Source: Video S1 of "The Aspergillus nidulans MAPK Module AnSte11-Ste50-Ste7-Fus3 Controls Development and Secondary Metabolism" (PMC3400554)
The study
The authors examine the fungal counterparts of the yeast mating-pathway kinases (AnSte11, AnSte7, AnFus3) and the adaptor AnSte50. They use deletion mutants, protein purification, interaction assays and live imaging to ask what these proteins do and where they are in the cell.

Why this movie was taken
It is part of the live-imaging work on single tagged module proteins. The filament is a hypha grown in liquid minimal medium. Green is AnSte7 (MkkB, the middle kinase, a MAP2K) fused to sGFP and expressed from its own promoter; red is mRFP-tagged histone 2A, which marks the nuclei. There is no separate membrane marker in this movie. One panel, both colours merged. Single focal planes from a spinning disc confocal microscope, one every 2 min, 14 frames, clock 00:00:00 to 00:26:00 (26 min). Scale bar 1 µm.

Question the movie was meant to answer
Where is the AnSte7-GFP signal in the hypha relative to the nuclei and the cell edge, and does its position change over time?

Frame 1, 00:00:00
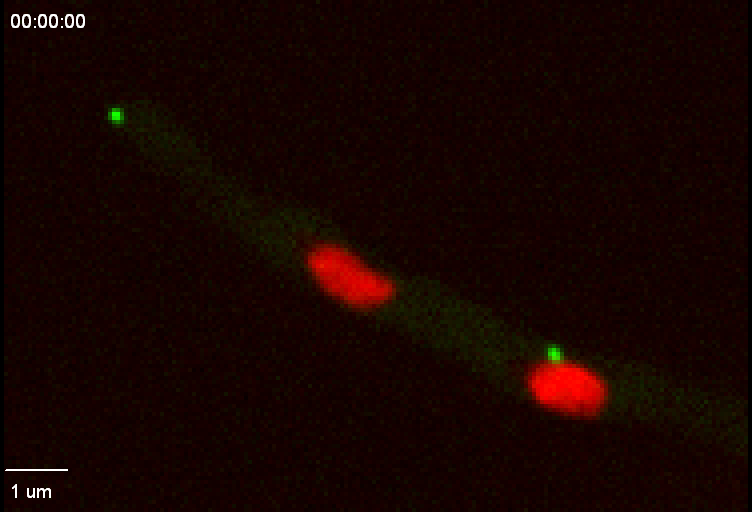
A hypha of Aspergillus is a multinucleate tube that grows at its apex, where secretory vesicles deliver new membrane and wall. In yeast mating, a three-kinase cascade passes the pheromone signal on by phosphorylation: Ste11 activates Ste7, Ste7 activates Fus3, and Fus3 enters the nucleus to act on transcription factors. Ste50 helps Ste11 join its upstream activators. Here the middle kinase, AnSte7, is expressed from its own promoter, so the movie asks where the signal relay sits between cell edge and nuclei, and whether it moves.

At the start, AnSte7 is partly concentrated at two small sites, with the rest spread thinly through the cytoplasm as a faint haze. One punctum sits at the hyphal end, slightly to one side of the apical dome. The other abuts the second nucleus, in the narrow space between it and the lateral cell edge, about 0.2 µm inside the haze margin. It could be at the nuclear envelope, or in cortex or cytoplasm lying close by; without a membrane marker, one plane cannot decide. Each punctum is about the size of the resolution limit, so it may be a cluster of kinase molecules or a vesicle carrying them. Both nuclei have smooth, compact histone signal, consistent with interphase. The AnSte7 haze is about a third as strong over them as in the cytoplasm between them, so the nuclei look depleted of kinase, although a low nuclear pool is not excluded.

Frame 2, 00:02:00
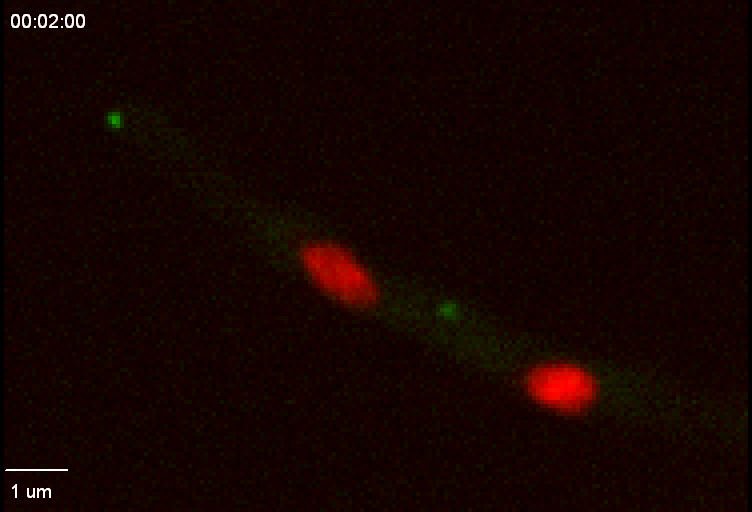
AnSte7 keeps its place at the hyphal end but not beside the second nucleus. The terminal punctum persists, dimmer, while the nucleus-associated one is gone and a fainter punctum now lies between the two nuclei, about 1.8 µm closer to the tip by the scale bar and near the same flank of the hypha. The simplest reading is that one AnSte7 particle left the nucleus and moved tipward. With 2 min between frames, though, the first could have left the focal plane or dispersed while another came into view.

If it is the same particle, its net speed is only about 15 nm/s. That fits slow diffusion of a large complex or vesicle, or brief motor-driven runs with pauses, since motors typically move far faster. Either way, the nuclear contact looks transient, which weakens the idea of a stable envelope-anchored site. Neither nucleus gains visible AnSte7, and the terminal punctum does not advance, so there is no measurable growth yet. Its dimming need not mean lost kinase: the histone signal of both nuclei falls by almost a third over the same 2 min and both cover less area in this plane, as expected if the focal plane shifted.

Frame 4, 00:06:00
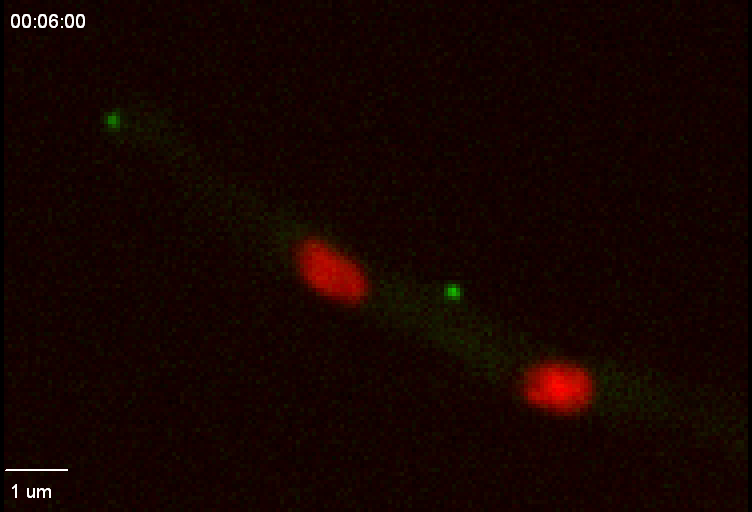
AnSte7 now moves from flank to flank instead of on toward the tip. Between the nuclei, a punctum appears near one flank at 4 min, and at 6 min near the opposite flank, the one it occupied at 2 min, where it now lies just beyond the edge of the cytoplasmic haze. If it is one particle, its two steps are about 0.5 and 0.8 µm: first diagonally, 0.3 µm away from the tip, then mostly across the hypha and 0.4 µm tipward, with almost no net advance along the axis. This weakens my earlier idea of tipward transport.

Axial steps this small over 2 min are slow for a free particle, so it may be loosely tethered, perhaps to the plasma membrane. In all three frames it lies within 0.2 µm of a haze edge, which fits a particle that keeps to the cortex, but it could have crossed through the cytoplasm between frames, or two different particles could look similar. It is about three times brighter at 4 min than at 2 min while the nuclei barely change, so it probably moved more fully into the focal plane.

The terminal punctum stays put, so part of AnSte7 is held there, and neither nucleus clearly gains kinase.

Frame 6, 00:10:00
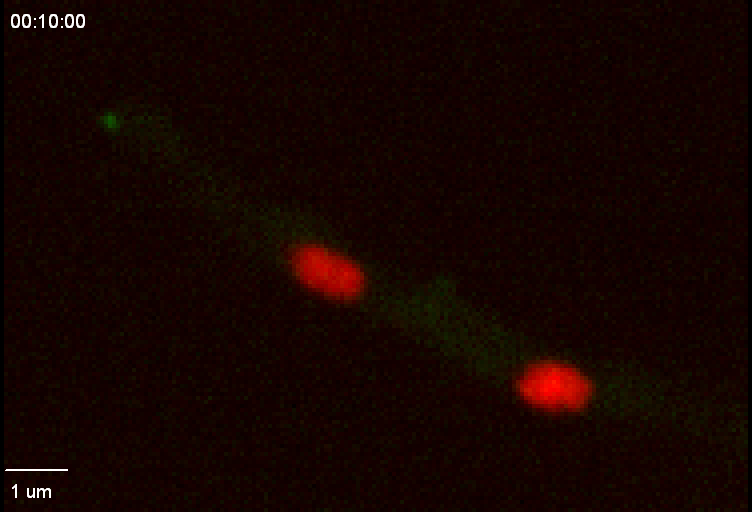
The AnSte7 cluster at the flank between the nuclei now stays in place but fades. It sits almost still from 6 to 8 min while becoming dimmer and broader, and by 10 min only a faint bulge of haze marks the site. A pause of at least 2 min at the cell edge supports loose tethering there, probably at the cortex. The broadening fits either a particle slipping out of the focal plane or a cluster releasing kinase into the cytoplasm. Bleaching alone would not broaden it, and the surrounding haze does not dim to match.

At 8 min the terminal punctum and the histone signal of both nuclei dim together, so a small focus change contributes to the first part of the fade. By 10 min the histone signal has recovered and the terminal punctum has stopped dimming, yet the flank cluster keeps fading, so that loss is local to this particle. The apical pool of AnSte7 is therefore the more persistent one in this plane. That punctum and both nuclei shift together by about 0.05 µm, as expected from drift of the whole hypha, so growth is still not measurable. Neither nucleus visibly takes up the lost signal.

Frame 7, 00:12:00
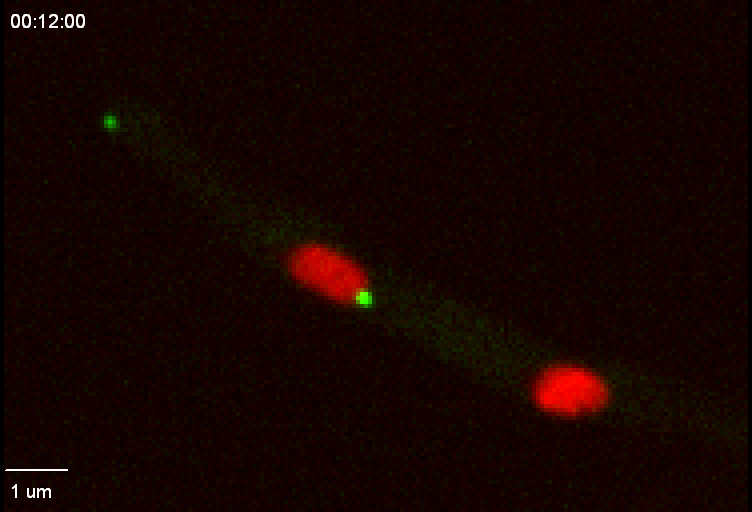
AnSte7 returns to a nuclear edge, this time at the first nucleus. A bright, compact punctum touches its rear end, the end facing away from the tip, where none was visible at 10 min. If this is the particle that faded at the flank, it moved about 1.3 µm tipward and across the hypha. Its sharp, strong signal favours that particle having left the focal plane rather than dissolving. The plane itself probably shifted too, because the histone signal of both nuclei rises by about a fifth and the apical punctum doubles in brightness, so a different particle already at this nucleus could have come into view.

Contact with a second nucleus makes the nuclear periphery look like a recurrent stop, perhaps at the envelope. Chance passage through a narrow tube remains possible, and the nuclear interior shows no clear gain of kinase.

The second nucleus shifts about 0.25 µm away from the tip while the first nucleus and terminal punctum barely move, so this is more than whole-hypha drift. Microtubule motors are a likely cause, since dynein is needed to distribute nuclei along Aspergillus hyphae (PMC6065395), but no motor or microtubule is labelled here. The apical AnSte7 pool persists, without measurable tip growth.

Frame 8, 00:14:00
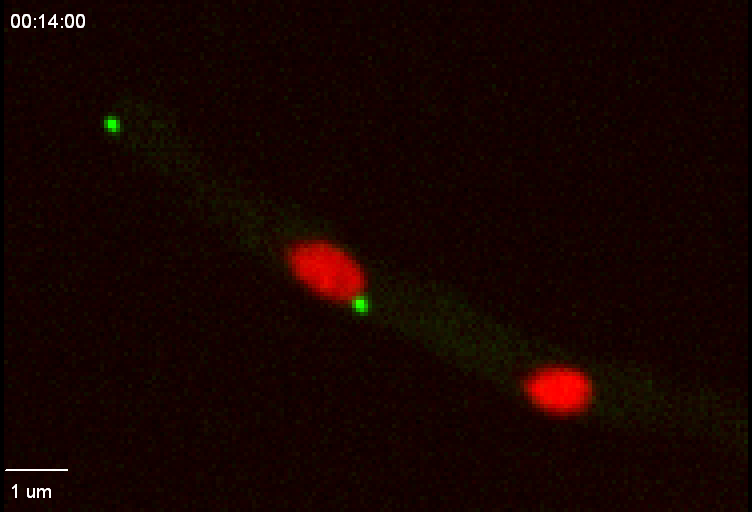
AnSte7 is still at the first nucleus, in the first nuclear contact seen in two consecutive frames. The punctum shifts only about 0.1 µm, from overlapping the nuclear rear to touching it from the side nearer the lateral cell edge, while that nucleus barely moves. Such a small net step suggests loose holding, which tempers my earlier view that nuclear contact is brief. The tether could be the nuclear envelope or nearby cortex; because the nucleus stays put, we cannot test whether the two travel together. Its interior shows no visible gain of AnSte7.

The second nucleus moves back about 0.2 µm tipward, undoing most of its last shift. That fits opposing microtubule-based pulls or passive jostling better than steady migration.

The terminal punctum brightens without advancing, regaining its starting brightness. Irreversible bleaching therefore cannot explain its earlier dimming. The first nucleus's histone signal sank and returned in step with it, and chromatin would not lose and regain histone in this way, so a focus shift is the likelier cause than exchange of kinase with the cytoplasm. The apical pool persists, and growth remains unmeasurable.

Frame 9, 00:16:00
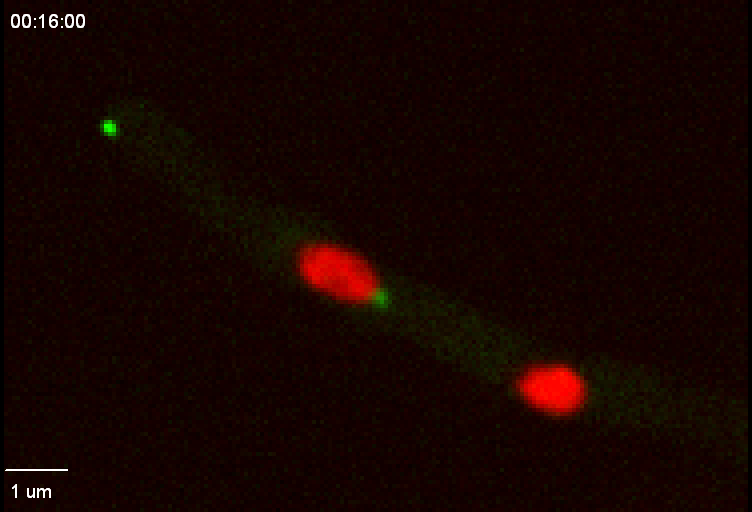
AnSte7 stays with the first nucleus as that nucleus moves, the test that was missing at 14 min. The nucleus shifts about 0.2 µm away from the tip, and the punctum moves a similar distance along the hypha while sliding about 0.25 µm across it, from the nucleus's side to its rear end. This favours a loose attachment at or near the nuclear envelope over a fixed cortical site, although one small shared step could be coincidence or common cytoplasmic flow.

The punctum is now dimmer and more blurred, while the apical one stays sharp and bright. A general focus change or bleaching is therefore unlikely; the particle has probably rolled partly out of plane around the nucleus, or is losing kinase. The nuclear interior shows no clear gain.

The second nucleus creeps about 0.1 µm tipward, so the nuclei approach each other, consistent with independent microtubule-based pulls. The apical punctum shifts slightly sideways, without measurable growth.

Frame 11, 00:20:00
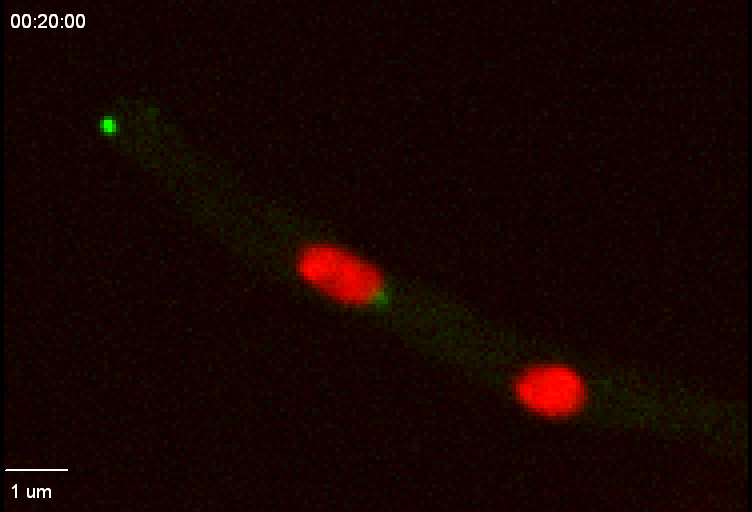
AnSte7 is now held at the rear of the first nucleus: the punctum stays within about 0.1 µm of its 16-min position. Nuclear contact has now appeared in five consecutive frames, from 12 to 20 min, so my early view that such contacts are brief does not hold for this nucleus. Free diffusion would probably have carried a particle farther, so a tether at or near the envelope is likely. The punctum lies near the hyphal midline, roughly 0.3 to 0.4 µm from either side edge of the haze, so it is not on the lateral cortex in this plane. Because the nucleus itself barely moves, an anchor on the cortex above or below it is not excluded.

At 18 min the punctum overlaps the histone edge, but it may lie just above or below the nucleus, so this does not show entry. By 20 min it is about a third fainter while the apical punctum stays bright and the histone signal of both nuclei rises, which suggests local kinase loss or a particle slipping out of plane. The nuclear interior shows no clear gain.

The second nucleus fills out by about a tenth in this plane and looks slightly rounder, with little net travel, probably from a small tilt or focus shift. The apical AnSte7 pool holds its place, without measurable tip growth.

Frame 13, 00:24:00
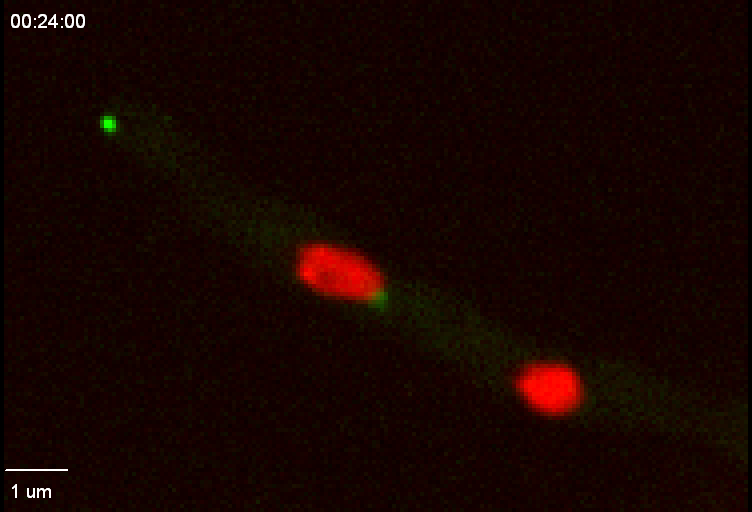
AnSte7 remains parked at the rear of the first nucleus, now for seven consecutive frames (12 to 24 min), and net movement since 20 min is less than 0.05 µm. Its punctum dims by about a third at 22 min, then recovers at 24 min, staying equally blurred throughout, while the apical punctum and the histone signal of the first nucleus hold steady. That recovery weakens my suggestion of steady kinase loss: small excursions above or below the focal plane fit better, although exchange with cytoplasmic kinase could also do it. The long stay strengthens the case for a tether, but the nucleus is nearly still too, so the envelope and a cortical site above or below it remain unseparated.

The second nucleus tapers toward the tip without travelling. A microtubule pull on its spindle pole body could draw it out this way, as could a tilt. A darker patch in the first nucleus's histone signal is probably the nucleolus, which is poor in chromatin; no AnSte7 is visible there.

The apical AnSte7 pool stays sharp and bright, with no measurable tip growth.

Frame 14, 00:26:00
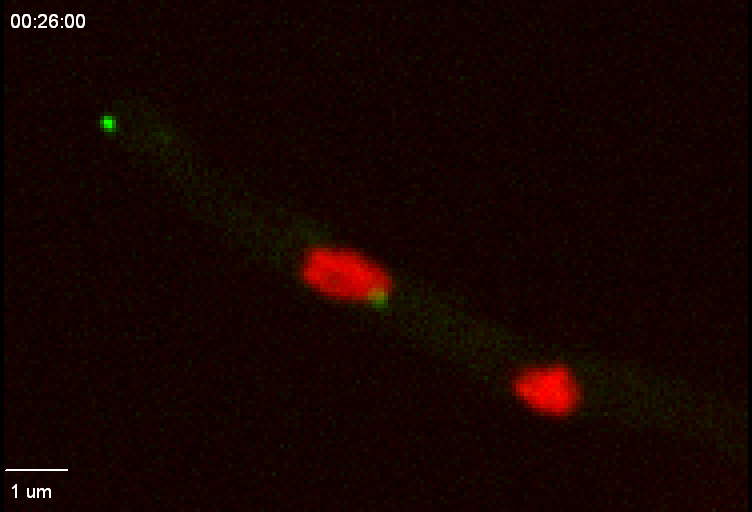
AnSte7 stays put while the first nucleus slides past it. That nucleus shifts about 0.1 µm away from the tip, but the punctum does not measurably move and now overlaps the histone edge. This is the reverse of the shared step at 16 min, so it weakens the case for a rigid envelope anchor. An envelope tether loose enough to slide, or an anchor on the cortex above or below, fits both steps better; the punctum is still near the hyphal midline, away from both lateral edges. The 0.1 µm difference is close to the limit of measurement. The punctum also brightens by about a third while the apical one dims slightly, again as if it moves in depth rather than steadily losing kinase. The overlap probably places the particle above, below or against the nucleus, and is not evidence of entry.

The second nucleus tapers more sharply toward the tip with almost no travel, and loses more histone signal in this plane than the first, so a tilt or partial exit from the plane is likely, though a microtubule pull could accompany it.

Across the 26 min, one AnSte7 pool persists at the hyphal end without measurable tip growth. A second, if one particle, roams between nuclei and flanks, then lingers beside a nucleus. Neither nucleus visibly accumulates kinase: the haze over both stays weaker than in the cytoplasm, although a low pool could be missed. The movie shows position only, not kinase activity.

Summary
In yeast, the counterpart of AnSte7 relays a signal from Ste11 to Fus3, which can then enter the nucleus. This hypha keeps AnSte7 partly as a faint cytoplasmic haze and partly in no more than two clear puncta. One stays at the hyphal end, toward one shoulder of the apical dome, for all 26 min, sliding about 0.2 µm, mostly sideways. Its brightness follows the histone signal of the first nucleus, so most of its dimming and recovery is probably focus. The other, if it is one particle, roams and then lingers. It abuts the second nucleus at 0 min, lies near one flank between the nuclei at 2 min, near the opposite flank at 4 min, back at the first flank at 6 min, and fades by 10 min. At 12 min a punctum appears at the rear of the first nucleus and stays there to 26 min. It shared one nuclear step at 16 min but not the one at 26 min, and from 16 min it lies near the hyphal midline, so its anchor could be a loose envelope tether or cortex above or below, but not the lateral cortex in this plane. Neither nucleus visibly accumulates AnSte7; both stay dimmer than the surrounding cytoplasm. The nuclei shift by fractions of a micrometre, perhaps pulled by microtubule motors, and tip growth is not measurable. By the scale bar the haze is only about 0.9 µm wide, whereas *A. nidulans* hyphae in other work are 2 to 3 µm wide (PMC8092280), so true distances may be larger.

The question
Partly answered. AnSte7 has a persistent site at the hyphal end in every frame and a changing second site. That site is beside the second nucleus at 0 min, at the apparent lateral edge at 6 min, absent as a clear spot at 10 min, and against the first nucleus from 12 to 26 min. Position therefore changes for one pool but not the other. These places match those reported for this module in other work: hyphal tip, plasma membrane and nuclear envelope (PMC6224500). The movie does not show delivery from tip to nucleus: the apical punctum never leaves, and 2-min gaps in one plane cannot prove particle identity. Without membrane or envelope markers, plasma membrane and nuclear envelope attachment remain inferences. Nuclear entry is not seen, though a weak pool could be missed.

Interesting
1. The apical AnSte7 punctum persists although the hypha does not measurably grow. Mature *A. nidulans* hyphae extend about 1 µm/min (PMC5880334) and germ tubes 4 to 5 times more slowly (PMC9882835), so growth would have been plain over 26 min. AnSte7 may mark a paused tip, or the hypha may simply leave the plane here. Persistence is clear; the cause is not. Test with z-stacks, a membrane dye and a Spitzenkörper marker, comparing growing and paused tips.

2. The mobile punctum roams for about 10 min, then stays beside one nucleus for at least 14 min. In the study's AnSte50 movie a punctum is against a nucleus in only two consecutive frames at 14 to 16 min before it is seen clear of it, so a long stay is not general to the module. This could mean capture, perhaps near the spindle pole body, the nuclear pores or the cortex. I am moderately confident of retention, but not of the site. Test with envelope, pore and spindle-pole markers, faster volumetric imaging, and microtubule or actin inhibitors.

3. The two puncta change brightness independently. The apical one dims to 8 min and is bright again at 14 min together with the first nucleus's histone signal, which points to focus. The mobile one does not follow either: it fades at 10 min and again after 14 min on its own, by leaving the plane or by exchanging kinase with the cytoplasm. Confidence in exchange is low. Test by photobleaching single puncta in z-stacks, with tagged AnSte11 or AnSte50 to ask whether the module assembles there.

